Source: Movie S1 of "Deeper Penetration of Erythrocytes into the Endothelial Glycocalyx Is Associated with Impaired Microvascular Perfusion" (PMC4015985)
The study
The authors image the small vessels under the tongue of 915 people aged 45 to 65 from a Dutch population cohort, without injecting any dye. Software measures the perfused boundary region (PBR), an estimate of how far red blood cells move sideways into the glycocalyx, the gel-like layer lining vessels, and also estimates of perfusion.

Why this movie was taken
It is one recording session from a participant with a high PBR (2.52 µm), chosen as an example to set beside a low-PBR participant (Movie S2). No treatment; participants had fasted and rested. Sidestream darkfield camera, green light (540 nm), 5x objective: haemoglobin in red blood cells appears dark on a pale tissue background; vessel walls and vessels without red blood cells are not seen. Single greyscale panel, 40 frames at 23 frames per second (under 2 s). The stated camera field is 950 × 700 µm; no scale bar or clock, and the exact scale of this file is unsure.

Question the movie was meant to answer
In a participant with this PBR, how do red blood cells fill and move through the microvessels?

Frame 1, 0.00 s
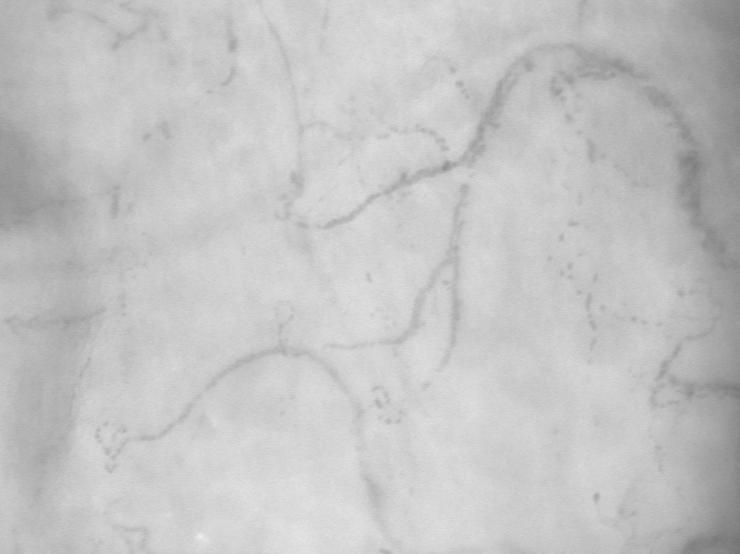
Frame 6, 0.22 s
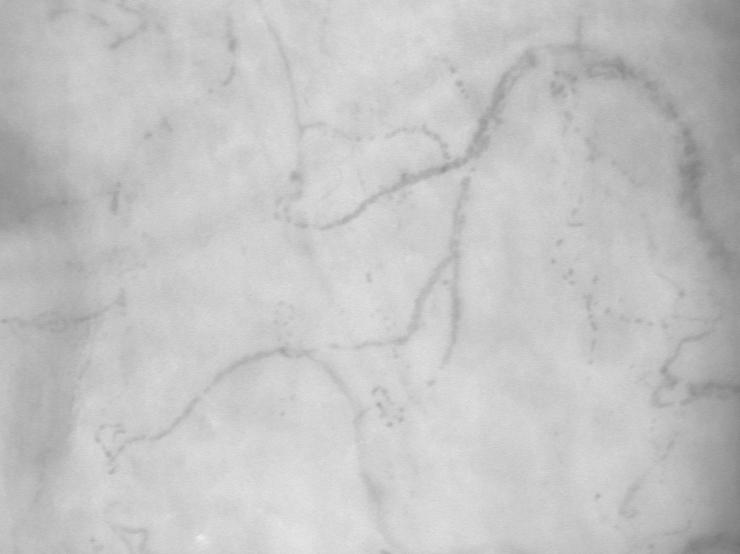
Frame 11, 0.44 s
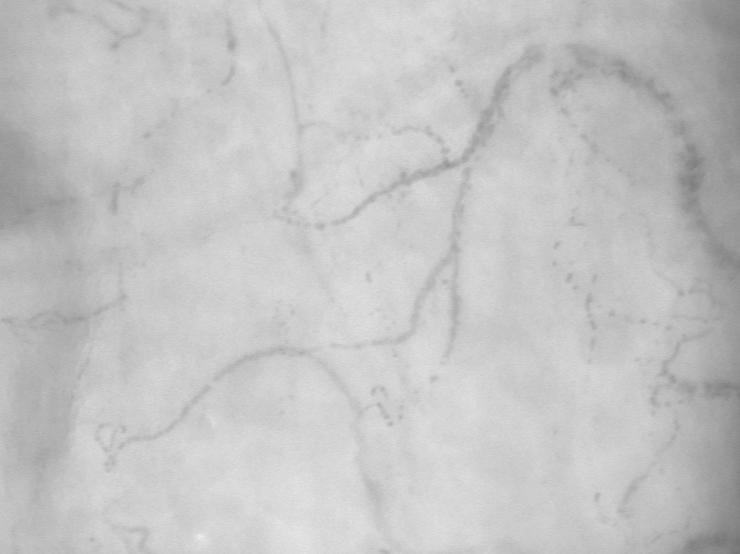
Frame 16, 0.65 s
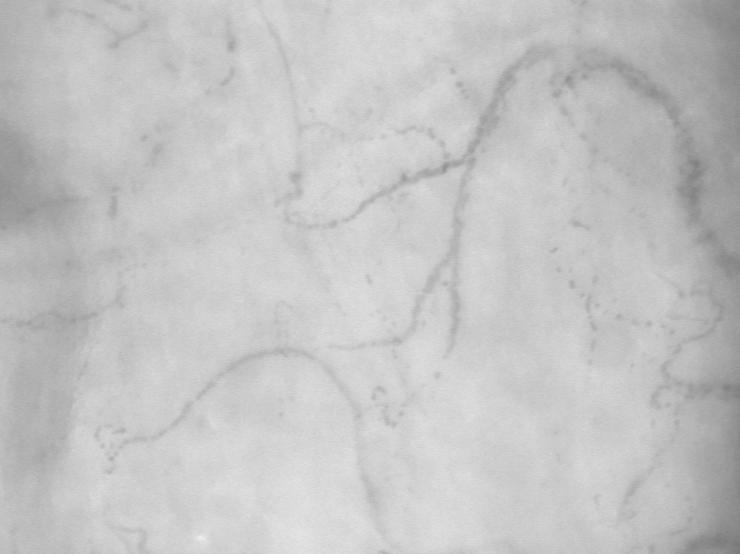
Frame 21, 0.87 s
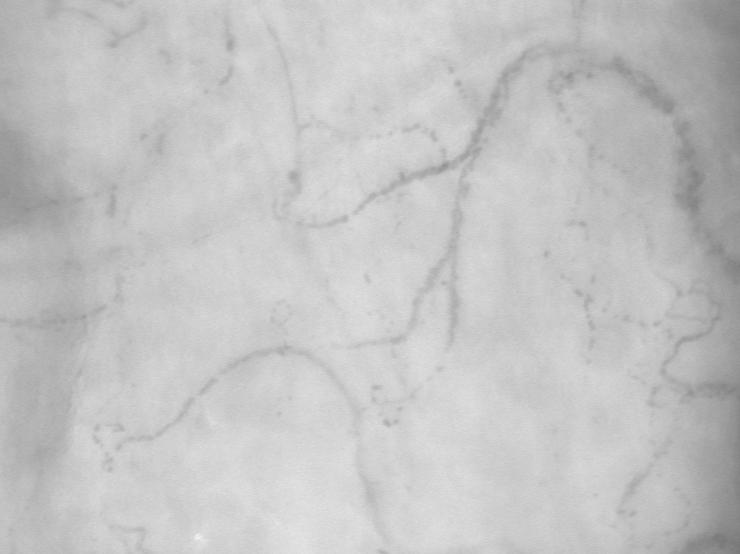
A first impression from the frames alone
Passing plasma gaps and clusters change column width within one vessel, which could raise a width-based PBR without any glycocalyx change. At fixed places in the far limb the visible column goes from dense and broad to pinched and pale (about 0.87-0.96 s), and to a few cells or a thin line (about 1.44-1.70 s). The near limb is often split lengthwise by a pale streak. PBR is estimated from variation in red-cell column width, so intermittent supply and unmixed streams could contribute to the variation that is read as penetration into the glycocalyx. That link is inference. The analysis may reject such segments.

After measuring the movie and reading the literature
Blood column width changes as cells drift past
In one slow small vein under the tongue, the dark blood column widens and narrows in patterns that drift with the red cells and add to a re-created width score, but whether uneven supply or real entry into the vessel lining causes this could not be settled.

Three tests that could settle the cause cannot be run here: the original software on filled-only frames, a wall or glycocalyx marker, and matched participants. One control also came out against my first argument, so the claim is narrow.

What is seen is clear. In this one venule, red-cell patterns climb the near limb and descend the far limb at about 60-90 µm/s on an assumed scale. At fixed far-limb places the column swings between broad and thin: 18.8 µm early and 8.8 µm from 1.44 s at one site, with a brief collapse in darkness at 0.91-0.96 s at another. Swings exceed camera noise, and width patterns travel with the flow in 16 of 18 far and 7 of 7 near windows. The near limb's lengthwise streak is real but uncommon, 5% of lines, and does not affect the score.

Our emulation of PBR, not the real software, gives about 2.8 µm (far) and 3.0 µm (near), where noise alone gives 1.4 and 0.9. It exceeds noise in 26 of 28 far and 12 of 12 near segments. In S2, six similarly wide, nearly full vessels give 0.7-1.2 µm, but that participant's flow also looks faster.

The cause is only partly supported. Travel rules out a fixed wall feature, but cells pushing outward would travel too; a simulated penetration-like stream both travels and falls with averaging. A test that does not share width with supply, using neighbouring stretches, favours supply in the far limb (23 of 28 segments, median r 0.32; narrowing 35%, widening 13%) and not in the near limb (3 of 12; narrowing 28%, widening 35%). Emulated PBR was higher at low supply in only 16 of 28 far and 7 of 12 near segments. The darker half of frames keeps about four fifths of the value. Narrow vessels show little. A fixed-boundary simulation shows that supply alone can raise the score, not that it did.

The source paper reports the PBR-filling correlation and attributes it to glycocalyx change, without testing measurement coupling. The nearest known work links falling packed cell volume with rising PBR in cats, and another proposes velocity dependence; haematocrit showed no significant correlation in healthy smokers. What remains new is a within-vessel, frame-by-frame description in one venule of one participant. It is a reasonable caution, not a demonstrated bias.

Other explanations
1. Real outward movement of cells into a damaged glycocalyx (the paper's reading). For: such excursions would also travel with the cells (control); near-limb columns exceed the well-supplied width in 35% of measurements. Against: far-limb changes are mainly narrowing; 8 µm vessels show little. No wall marker. About 0.3 as the main cause; not excluded.

2. Moving cells rearranging or clumping across the lumen, at constant supply and with no glycocalyx change. For: near-limb width is unrelated to neighbouring supply or axis darkness (median r -0.11 and 0.00), yet travels. Against: no direct test. About 0.4 for the near limb.

3. Camera noise and low contrast: noise-only PBR is 1.44 (far) and 0.88 (near), a real share, but it cannot travel. About 0.1 as the main cause.

4. Slow flow: faster flow would average width changes out. Averaging 12 frames lowers emulated PBR in 26 of 28 far and 12 of 12 near segments (medians 2.78 to 1.98 and 2.98 to 1.36). Shows speed dependence, not which biology is averaged. Speed and filling are confounded between S1 and S2.

5. Drift or focus: unlikely (under 0.05); low in-place correlation after registration. The far limb's lower part lies in a darker corner.

6. Split streams: excluding them hardly changes the value (2.98 to 2.93 near; 2.78 to 2.78 far). Rejected as a main contributor.

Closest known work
Nearest: PMC13713276 (opened; cats, volume overload). It hypothesises that lower packed cell volume alters red-cell lateralisation and raises PBR, and finds lower PCV associated with higher PBR 5-25 and 10-19 µm. Same: red-cell content may affect PBR. Differs: whole-animal association, no frame-level width. Left as new: only the within-vessel, frame-by-frame description in one venule.

PMC12967996 (opened): treats PCV as a methodological influence; no PCV effect on PBR in its own 19 cats.

PMC7980588 (opened): proposes velocity-dependent PBR and adjusts for feed-vessel velocity; framed as flow-dependent penetration.

PMC7757800 (opened): haematocrit not significantly correlated with the capillary measures in smokers; evidence against a strong bulk effect.

PMC6971307 (opened): lower filling in coronary patients even at equal PBR, so the two are partly separable.

PMC9674639 (opened): poor single-measurement repeatability. PMC8761653 (opened): says severe anaemia might affect results. PMC10476349 (opened): PBR rises in dogs on bypass; no red-cell content test in the passages read. PMC9122854 (opened): no matching passage.

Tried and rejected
Travelling bands and frame averaging as proof of supply: withdrawn, since a penetration-like control gives the same signs. Splitting on integrated darkness: circular, because darkness includes width. Depth split: modest and partly noise. Neighbour-supply split: near chance, 16 of 28 far and 7 of 12 near. Width against peak depth: weak, r -0.29 to 0.34. Darkness CV against PBR in wide segments of both movies: rho 0.86 (n 87), but shared width, non-independent segments and two participants; within S1 wide segments 0.19, p 0.27. Following the pattern cuts width SD from 3.06 to 2.16 µm (near) but only from about 3.1 to 2.7 (far). Simulated PBR is lower than in the movie and not monotonic. In vessel arcLL only 11 of 19 windows travel and 7 of 31 segments reach 1.5 times noise. First S2 run failed on a fitting error, redone.

